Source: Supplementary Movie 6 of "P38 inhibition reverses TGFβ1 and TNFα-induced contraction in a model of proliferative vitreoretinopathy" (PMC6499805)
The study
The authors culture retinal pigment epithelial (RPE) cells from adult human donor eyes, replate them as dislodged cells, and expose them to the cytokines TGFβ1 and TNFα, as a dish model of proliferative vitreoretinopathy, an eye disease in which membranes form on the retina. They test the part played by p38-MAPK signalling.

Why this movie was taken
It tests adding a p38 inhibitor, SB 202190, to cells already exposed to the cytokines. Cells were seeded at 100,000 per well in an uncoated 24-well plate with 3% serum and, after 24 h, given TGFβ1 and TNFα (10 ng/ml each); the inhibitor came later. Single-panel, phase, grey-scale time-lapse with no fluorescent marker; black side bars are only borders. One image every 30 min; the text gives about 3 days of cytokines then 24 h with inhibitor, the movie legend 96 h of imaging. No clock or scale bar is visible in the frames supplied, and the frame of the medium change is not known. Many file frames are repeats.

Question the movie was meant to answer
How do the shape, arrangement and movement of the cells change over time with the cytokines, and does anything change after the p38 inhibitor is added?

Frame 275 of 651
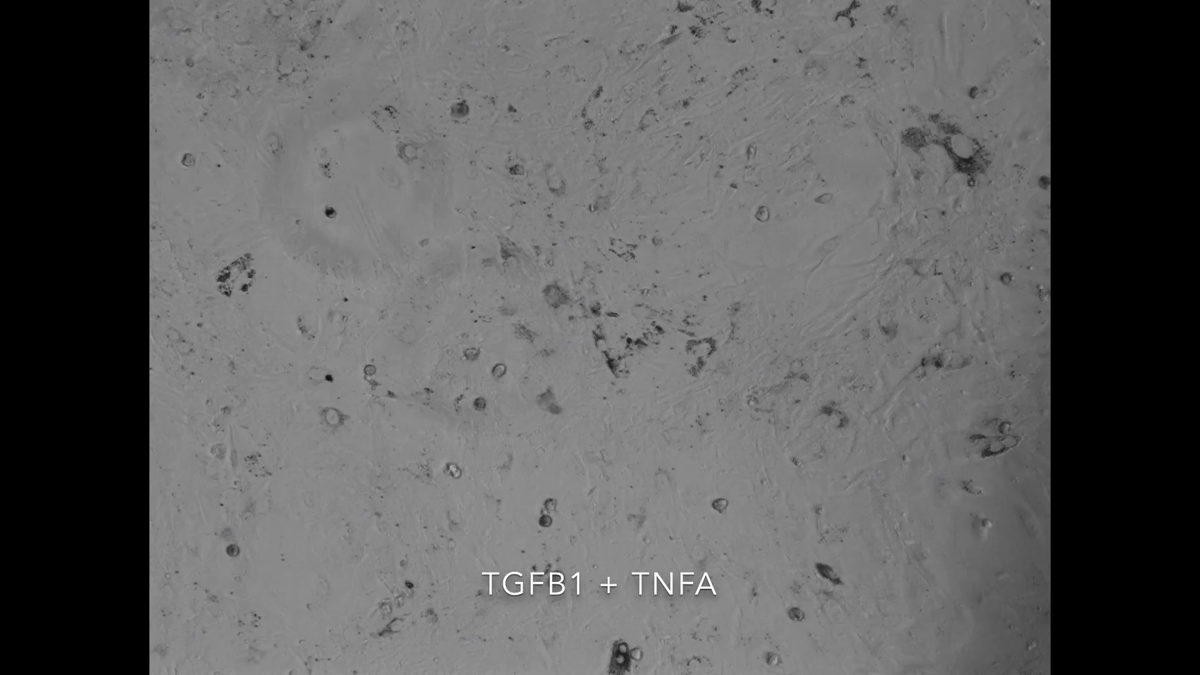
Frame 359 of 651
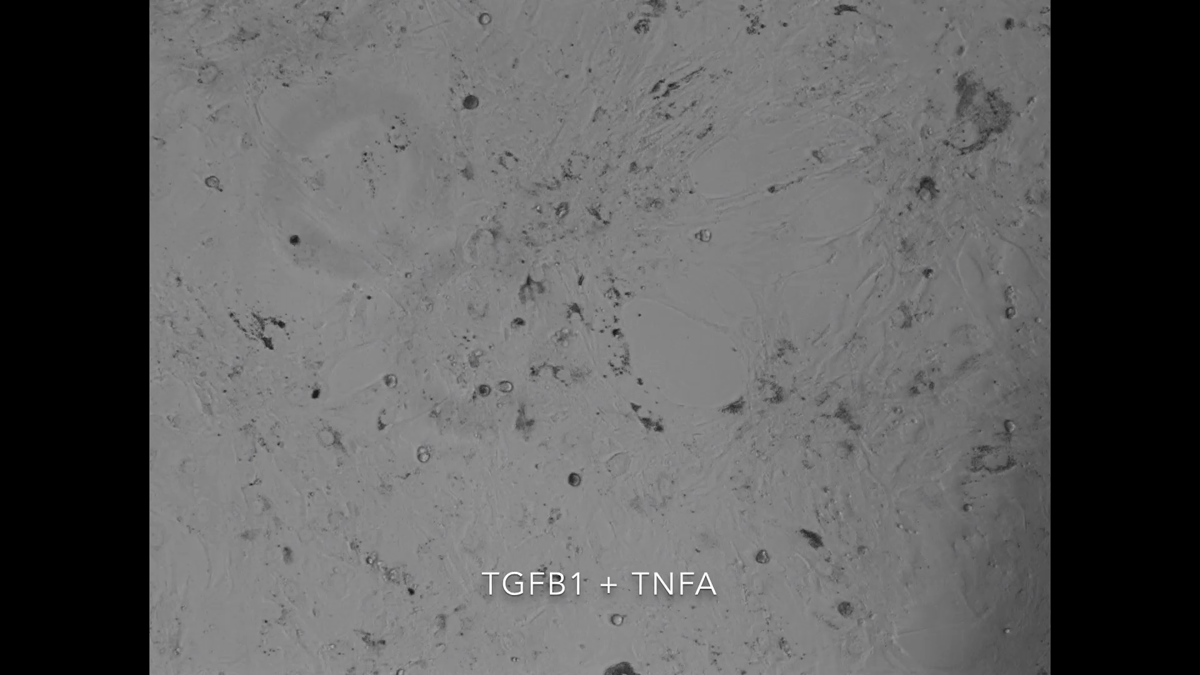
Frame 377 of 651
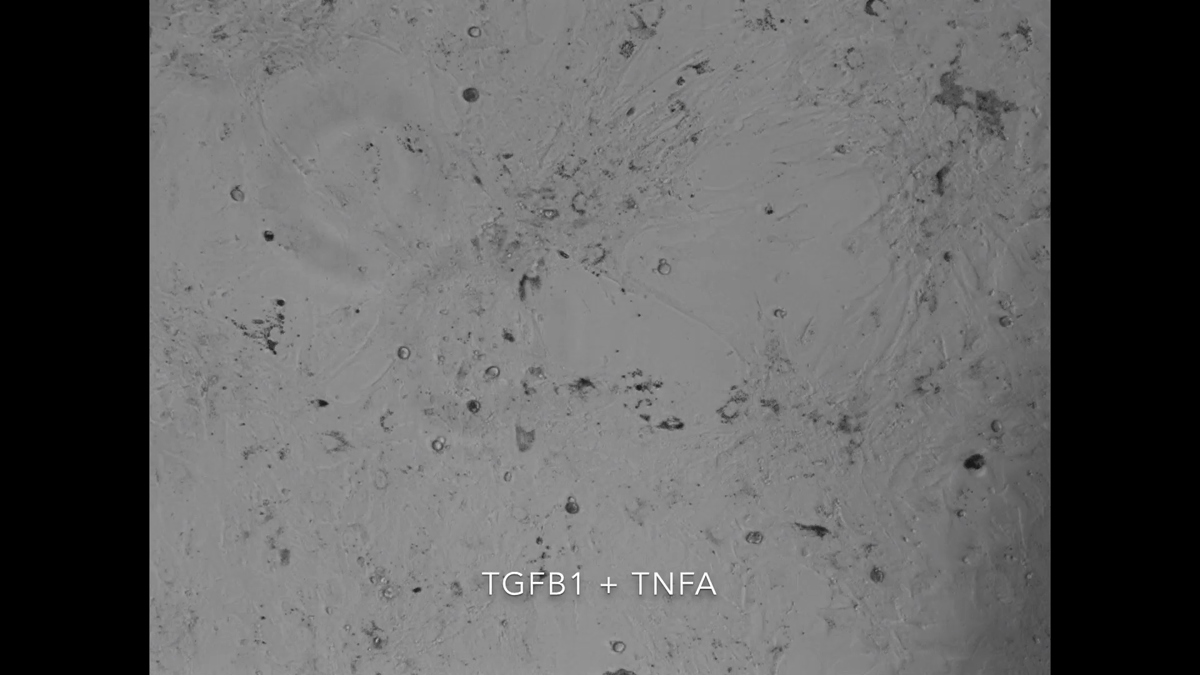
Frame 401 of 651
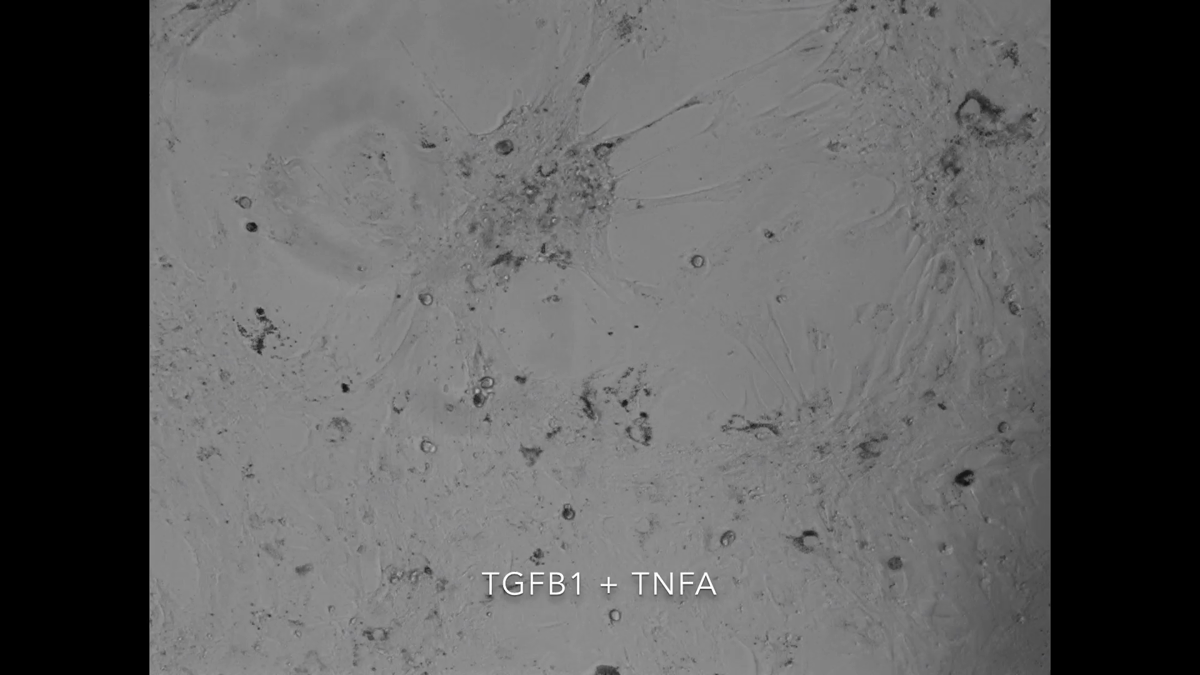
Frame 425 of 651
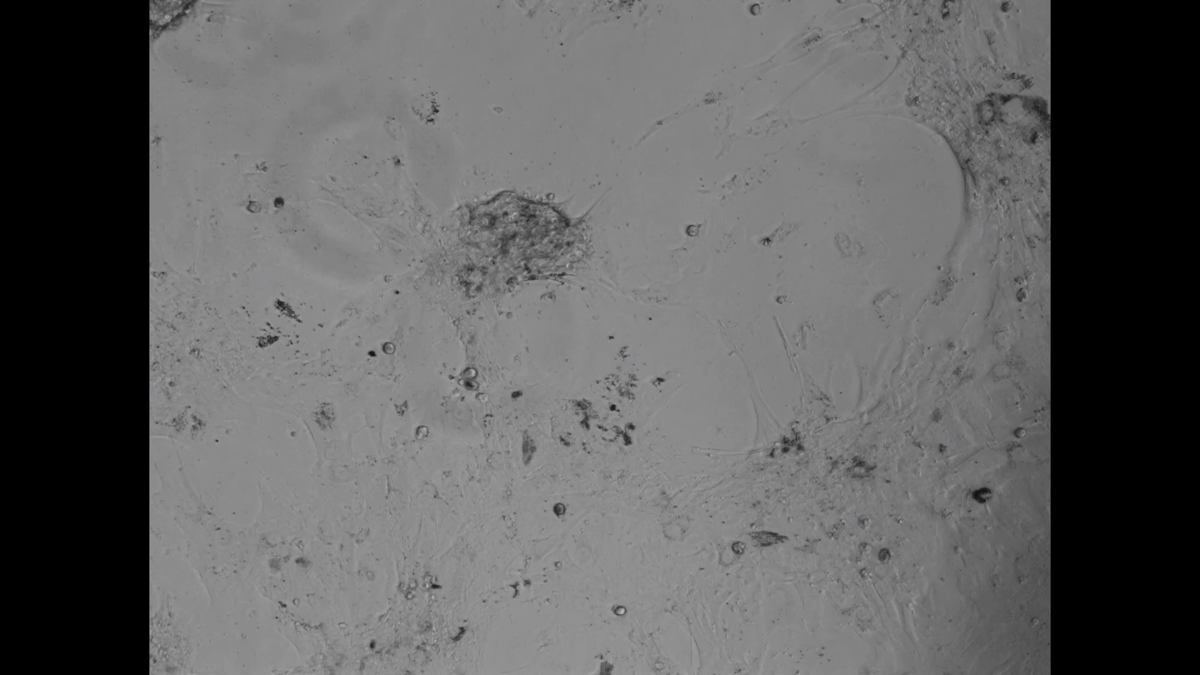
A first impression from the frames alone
The layer behaves like an active film that dewets: gaps open, merge, and leave a compact mound. Seen: discrete rounded gaps open, enlarge and join. Tissue gathers into bands, then cables, then a mound, and the mound shifts toward the side still anchored once the opposite side lets go. Slow shape change alternates with abrupt release. After the drug the mound flattens again. Established: contractile cell sheets can retract from a substrate when cell-generated tension exceeds adhesion. Inference: the cytokine pair may push the layer across a wetting-dewetting threshold, and p38 inhibition may push it back, perhaps with hysteresis because re-spreading is much slower than collapse.

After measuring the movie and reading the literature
Cytokine-treated eye cells tear open and ball up
Under two inflammatory cytokines a sheet of human eye pigment cells opens round holes that merge and the tissue shrinks into a mound, then partly re-spreads after a p38 blocker; the source paper already reports the contraction and its reversal, and hole-then-dewetting is published for muscle cell sheets.

What cannot be tested here comes first: no traction, stress, cable cutting, adhesion series or inhibitor dose series exists in these movies, so a wetting threshold and hysteresis remain untested.

What is seen is one field. Adult human RPE cells given TGFb1 and TNFa form a continuous elongated layer. Between the future mound and the large pigmented cell, two to three rounded holes appear at about frames 323-335, strands persist to about 367, and by 379-401 there is one opening. The low-texture fraction rises from about 0.06 to 0.45 by frame 421, and the mound's solidity from 0.65 to 0.94.

One step stands out. Between 415 and 419 the cables to the right vanish and a free curved edge appears; mound and right-hand tissue separate by 16.3 px, against -0.1 +/- 1.6 px (maximum 4.7) in 109 earlier steps. This suggests a link under tension. The match quality there is low, however, and the general test went against a wider claim: it found opposite-sided jumps in the TGFb1 control too, and almost none in Movies 4 and 5. Whole-field speed shows no bursts. Abrupt release is therefore one clear event and one weaker one at 455. The large 455-457 displacement is a stage jump.

Gap opening with masses occurs in 2 of 2 other double-cytokine movies and 0 of 3 controls, partly by eye, since the texture measure failed in Movie 5. After inhibitor, in this one movie, the mound spreads, gaps partly close and step speed about halves over 33 h.

Contractile rupture and retraction is the best explanation. The perturbations come from the paper: blebbistatin and W-7 abolish masses, and p38 inhibition prevents and reverses them. The text already says connected cells detach on contraction, in spurts that rip cells off the plate. It does not, in what was read, describe hole merging or dewetting.

That sequence is nonetheless in print. Smooth muscle sheets open contractility-driven holes, tear, retract and round up, modelled as brittle fracture followed by active dewetting and blocked by blebbistatin (PMC10008632). RAS-transformed epithelia dewet too (PMC8514103), and p38 inhibition was known to prevent RPE aggregates (PMC5515442).

What is left as new is the tissue: human RPE as another case. Verdict: a real observation, a fitting but untested name, and a known kind of event.

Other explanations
1) Brittle, fracture-like tearing versus fluid-like dewetting: not separable here, both inside the 80%; PMC10008632 uses fracture for the hole and dewetting for the later cluster. 2) Active crawling and aggregation without sheet tension: about 14%; for it, steady motion of about 3 px per step throughout and no field-wide bursts, and blebbistatin also impairs migration; against it, the separation at 419 when cables vanish. 3) Cell loss by death or toxicity as the main source of gaps: about 5%; rounded floating cells exist, but gaps begin before drug and tissue gathers into the mound. 4) Drift, focus or splice: about 1% for gaps and the 419 release; but the 455-457 displacement is a stage jump, and flattening across that cut cannot be timed. For re-spreading, medium exchange alone is not controlled in the movie; Fig. 6c includes TNT-medium wells.

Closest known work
PMC10008632 (opened by passages), nearest: smooth muscle cell sheets; contractility opens a hole, strained cells across it tear off, the sheet retracts to an aggregate, part tears off the substrate and it rounds up; modelled as brittle fracture then active dewetting; blebbistatin blocks it. Same: nearly the whole sequence seen here. Left as new: adult human RPE, induction by a cytokine pair, partial re-spreading with a p38 inhibitor (the last two already in the source paper).
PMC8514103 (opened): RAS-transformed MCF10A islands undergo active dewetting, blocked by ROCK or myosin inhibitors; confined islands on soft gel, edge retraction.
PMC5515442 (opened): TNFa + TGFb2 aggregates of ARPE-19, prevented by p38 inhibitor SB203580; holes not described in the passages read.
PMC6499805 (source, opened).
PMC13469578 (abstract opening only): modelled hole formation in cell monolayers. PMC6753015, Active wetting of epithelial tissues: cited in PMC8514103, not opened.

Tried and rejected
Field drift as cause of the mound shift: rejected before 455; whole-field shifts near 0 at release. Field-wide rhythmic bursts: not seen. Automatic release detector across all movies: failed as a discriminator, with more hits in the TGFb1 control than in Movies 4 and 5. Texture mask alone: insufficient, and it failed on Movie 5. Mound area at 457 discounted because of the stage jump. Checks failed on memory and argument errors and were redone.

